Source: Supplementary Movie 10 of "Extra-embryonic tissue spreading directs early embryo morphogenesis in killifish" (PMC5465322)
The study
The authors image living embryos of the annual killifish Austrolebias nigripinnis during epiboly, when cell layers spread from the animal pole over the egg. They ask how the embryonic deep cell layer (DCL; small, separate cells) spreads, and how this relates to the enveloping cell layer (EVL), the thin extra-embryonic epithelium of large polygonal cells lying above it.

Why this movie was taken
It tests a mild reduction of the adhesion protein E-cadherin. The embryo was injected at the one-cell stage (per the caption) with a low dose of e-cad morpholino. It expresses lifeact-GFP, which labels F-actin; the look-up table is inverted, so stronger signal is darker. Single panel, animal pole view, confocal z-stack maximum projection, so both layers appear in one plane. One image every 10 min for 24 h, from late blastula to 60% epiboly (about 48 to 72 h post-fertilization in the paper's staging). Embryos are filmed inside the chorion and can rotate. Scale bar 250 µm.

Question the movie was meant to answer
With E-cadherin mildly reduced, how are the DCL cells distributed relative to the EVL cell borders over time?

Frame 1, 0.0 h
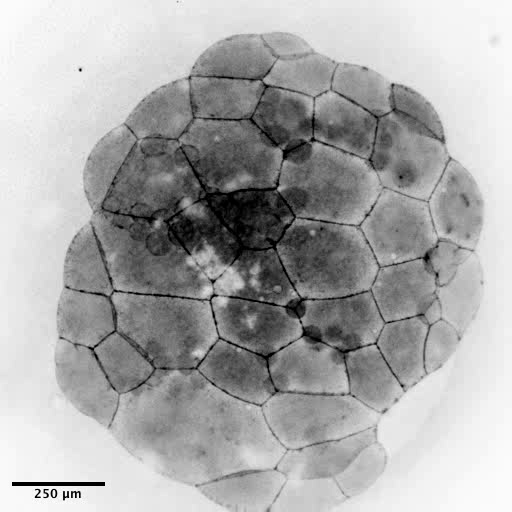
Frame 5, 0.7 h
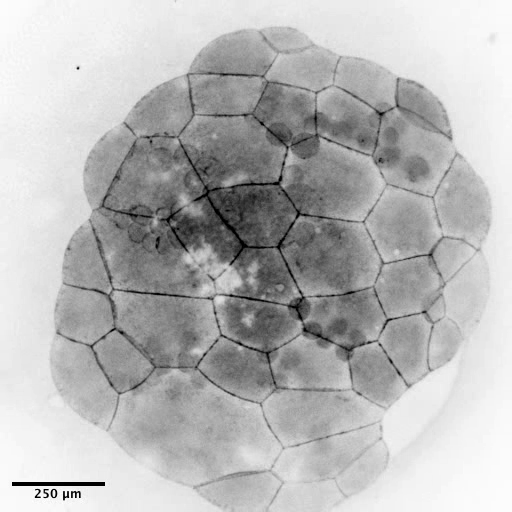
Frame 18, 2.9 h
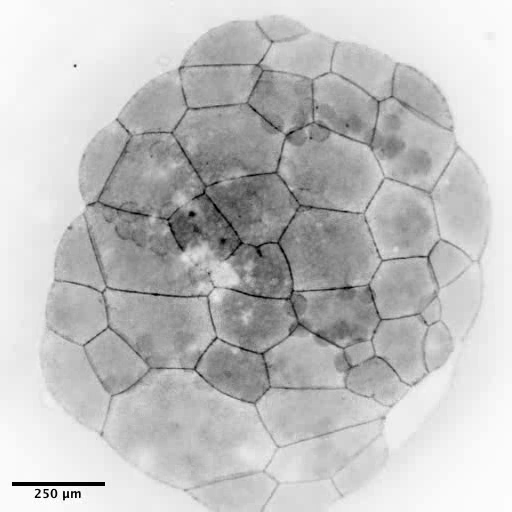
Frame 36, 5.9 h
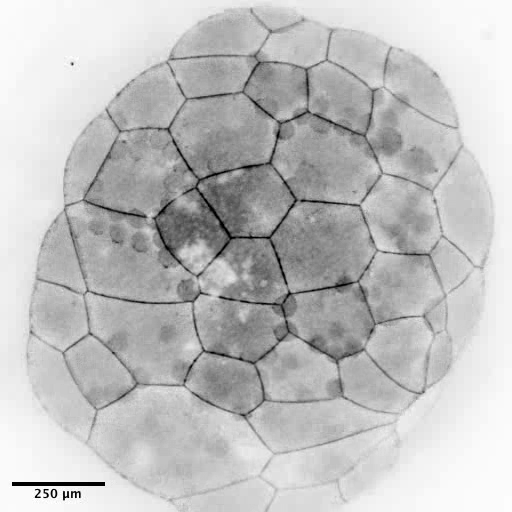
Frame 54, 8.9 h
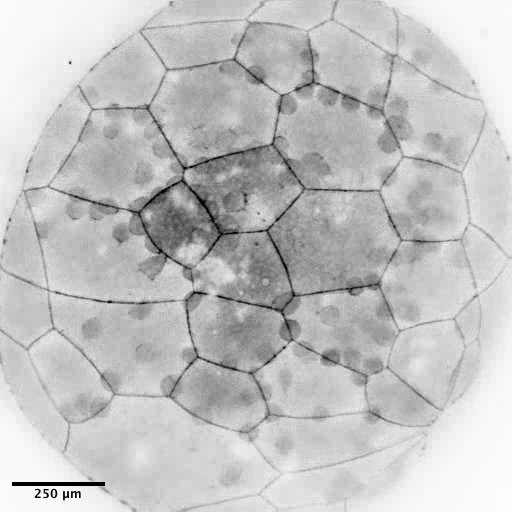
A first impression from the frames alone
Deep cells apparently stay on EVL three-way vertices for around 12 h or more despite low E-cadherin. In every sheet frame from 0 h to about 14.3 h a deep cell sits at the outer lower vertex, through the buckling of the EVL cell there (2.0 h) and strong stretching. At the second vertex one sits from about 12 h to near the end, including at 19.8 h when it is fringed with protrusions yet stays. Deep cells elsewhere exchange within a few hours. The notes report holds of only some hours. Vertices could concentrate adhesion, tension or a physical pocket that a mild knockdown does not weaken. Identity across frames is inferred, since one cell could replace another.

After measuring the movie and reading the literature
Two deep cells linger at corner points
In one killifish embryo with mildly reduced E-cadherin, two of two named corners of the covering cell layer each kept a single embryonic cell at or beside them for about 14 hours (one with a break), but similar long stays occur on ordinary cell borders and in an uninjected embryo, so corners are not shown to be special.

The test that matters most came out against a special role: the vertex advantage is not greater in the knockdown than in the control embryo (interaction includes zero at 2, 3 and 4 h), and the control has no vertex advantage.

Deep cells of the annual killifish crawl beneath a thin sheet of large EVL cells and gather along its borders. The first reader saw two corners of the sheet occupied for half a day although E-cadherin had been lowered.

The occupation is real at 2 of 2 named corners. Crops of every frame show one deep cell at the lower corner from the start to about 14.5 h, through buckling of the EVL cell above; it then leaves along a junction. At the second corner two cells are present; one leaves and the other is followed from about 10 h to the end, sliding away near 21-22 h and returning. The lower corner is really an almost four-fold point that opens into a junction about 100 um long. The fringed cell at 19.8 h lies elsewhere.

Are corners special? Between 10 and 18 h, 64% of corner cells and 52% of mid-junction cells stayed within 38 um for 3 h; only one of five lags excluded zero. The longest stay per site was greater at vertices (median 5.2 against 3.4 h; 21 and 20 sites; p=0.015) and border cells were 1.37-fold enriched near them, but three vertices were imperfectly tracked and bare nodes can fool the detector. At least 2 of 20 junction midpoints looked occupied by one cell throughout. In the control, 3 of 49 vertices were held for 9 h or more at 10-min timing.

The phrase 'despite low E-cadherin' is also insecure. The authors' gel shows strong normal message at 48 h, when the movie begins, and clear mis-splicing only by 72 h (Supplementary Fig. 4c). The early stay may therefore have happened with little loss.

The best reading is known border attraction with slow random motility, perhaps with a small corner bonus. The stays are seen; the cause is untested, and the claim covers this embryo only. The source paper establishes border attraction and plots border distance for this knockdown (Fig. 10l,m); in what I opened it does not treat vertices or dwell time. My searches found no direct precedent. Several embryos at graded doses, with depth, would be needed to go further.

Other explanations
(1) A vertex-specific trap that resists mild knockdown: for, the measurements just listed, and knockdown survival at 4 h close to control at vertices (0.54 vs 0.59) but lower on junctions (0.37 vs 0.57); against, all those contrasts and the interaction include zero, and with 7.5-min control frames the junction gap shrinks to 0.37 vs 0.45; control shows no vertex advantage; site B's cell leaves and returns. About 15%. (2) Large, slow, undivided cells: A and B look larger than neighbours (eye impression), but pooled large vertex cells leave sooner than small ones (0.42 vs 0.78 at 3 h) and vertex cells were not larger than junction cells (50 vs 55 um). About 7%. (3) Different cells replacing one another: against, continuous overlap in every frame at both sites; below 5%. (4) Chance overlap in projection: depth is not in the movie; unlikely because cells move with the stretching vertices; below 5%. (5) Site A held by a newly growing junction of a four-fold point: possible, 1 case, untested.

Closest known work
Nearest opened: PMC5465322 (source), same species and knockdown, attraction of deep cells to EVL borders; what is left as new is only the description of single-cell stays at vertices and the vertex/junction comparison, which is near null. PMC10067630 (opened, keyword passages): killifish aggregation model with a smooth-sphere EVL; no vertices. Not opened, search abstract only: PMC3744077 (zebrafish deep-cell tracks, non-directional intercalation), PMC8121105 (T cells crossing at tricellular junctions), PMC13128136 (border-cell model along nurse-cell interfaces).

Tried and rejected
Watershed propagation failed after about frame 80 in the bright patch; replaced by tracked vertices, of which 8, 16 and 18 are later imperfect. Barycentric correction favours vertices, so junction-specific interpolation was used for the main test; the barycentric version was kept only to match the control. The tracker breaks in crowds: it gave 3.0 h at site B and 6.0 h at site A's lower node within an 8 h window. Automatic detection is unreliable before about 10 h, so site A rests on eye-read crops. Knockdown interior cells left sooner than control interior cells at 2 h (0.54 vs 0.82) with 10-min timing, but not with 7.5-min timing and only 16 control tracks. Not tested: depth, graded doses, laser cuts, E-cadherin level in this embryo, other embryos.

